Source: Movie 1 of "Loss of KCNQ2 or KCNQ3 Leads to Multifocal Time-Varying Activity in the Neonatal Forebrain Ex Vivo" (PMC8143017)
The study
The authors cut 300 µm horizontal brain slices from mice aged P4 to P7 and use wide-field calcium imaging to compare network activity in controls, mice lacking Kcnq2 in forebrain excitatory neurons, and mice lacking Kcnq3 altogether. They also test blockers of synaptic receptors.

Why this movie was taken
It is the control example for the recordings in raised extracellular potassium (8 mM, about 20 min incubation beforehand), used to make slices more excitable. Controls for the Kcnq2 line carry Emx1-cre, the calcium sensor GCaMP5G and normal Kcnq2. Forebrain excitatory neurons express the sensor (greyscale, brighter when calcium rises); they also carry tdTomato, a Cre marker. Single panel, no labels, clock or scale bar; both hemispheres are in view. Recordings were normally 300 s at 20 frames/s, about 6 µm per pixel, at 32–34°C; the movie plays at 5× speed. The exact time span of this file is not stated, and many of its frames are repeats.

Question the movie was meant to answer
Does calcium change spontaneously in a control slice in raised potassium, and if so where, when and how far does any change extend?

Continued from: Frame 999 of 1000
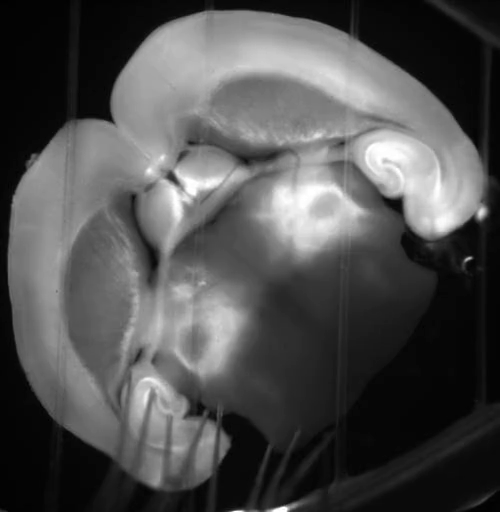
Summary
In this control slice GCaMP5G reports spontaneous firing of excitatory neurons at several caudal sites in both hemispheres. Raised potassium brings them closer to threshold, and recurrent glutamatergic connections probably turn local firing into bouts, which calcium clearance, synaptic depression and slow potassium currents probably end.

In the hemisphere free of slice-holding threads, the caudal pole (probably medial entorhinal or parasubicular cortex) and caudolateral cortex (probably lateral entorhinal to perirhinal) fire in alternation until about frame 340. One bout travels from pole to lateral cortex (frames 303–317) and returns. Both then fall silent until frame 773, when lateral cortex ignites and a wave reaches the pole by 777. A last bout starts at the pole at 983 and is unfinished at 999.

In the other hemisphere, the pole fires near frames 97–150 and almost continuously from 281 to about 800, through most of the first hemisphere's silence. Its caudolateral cortex fires shorter bouts, near 77, 299, 331, 435, 507, 613, 701, 903 and 941.

Hippocampal CA3 bursts throughout, about 15 times on the free side and 17 on the other, moving from the CA2 side toward the hilus. These resemble giant depolarizing potentials (PMC6255825). The file gives no reliable time in seconds.

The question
The movie answers it largely. Calcium does change spontaneously, without visible stimulation, at six places: CA3, the caudal pole and caudolateral cortex of each hemisphere. The subicular border joins the larger bouts on the free side. CA3 bursts recur every 40–75 frames or so, with some gaps of 100 to 125. Cortical bouts come in irregular clusters: free side frames 1–343, 773–850 and 983 to the end; other side as above. The farthest cortical spread is between pole and caudolateral cortex (clear at 305–317, 773–779 and 983–989), within one hemisphere. Rostral neocortex and striatum show no bout. Beyond the pole and lateral cortex of the free side, no pair of sites was reliably locked in time, so activity is bilateral but not clearly synchronised. Faint or sparse firing, and the last bout's final reach, remain unresolved. One control slice cannot show what Kcnq2 or raised potassium contributes.

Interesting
First, pole and lateral cortex of the free hemisphere take turns, and either can start: lateral cortex at frame 773, pole at 983. In the early phase the pole follows lateral peaks by about 16–20 frames. Reciprocal excitation would explain this. I am fairly sure of the alternation, less of its cause. A cut between the sites, or local glutamate-receptor block, would test it.

Second, the free hemisphere's cortical bouts stop at nearly the same rostral position, in almost all the lateral rises compared. This could be a boundary in connectivity, inhibition or excitability, perhaps near the rhinal sulcus. GABA-A receptors restrain firing in neonatal rat entorhinal cortex (PMC4476761). I am fairly sure it repeats, less sure of its exact place because of compression. Mapping it against area markers and adding a GABA-A blocker would help.

Third, CA3 keeps bursting while its entorhinal neighbour is silent for hundreds of frames, and its bursts do not restart that cortex. In neonatal rats in vivo, medial entorhinal firing leads hippocampal sharp waves (PMC11082381). Here CA3 probably generates its own bursts, with entorhinal input adding to some, as near 779. I am confident of the independence, less of any coupling. Cutting the perforant path while imaging both would show what entorhinal input adds.

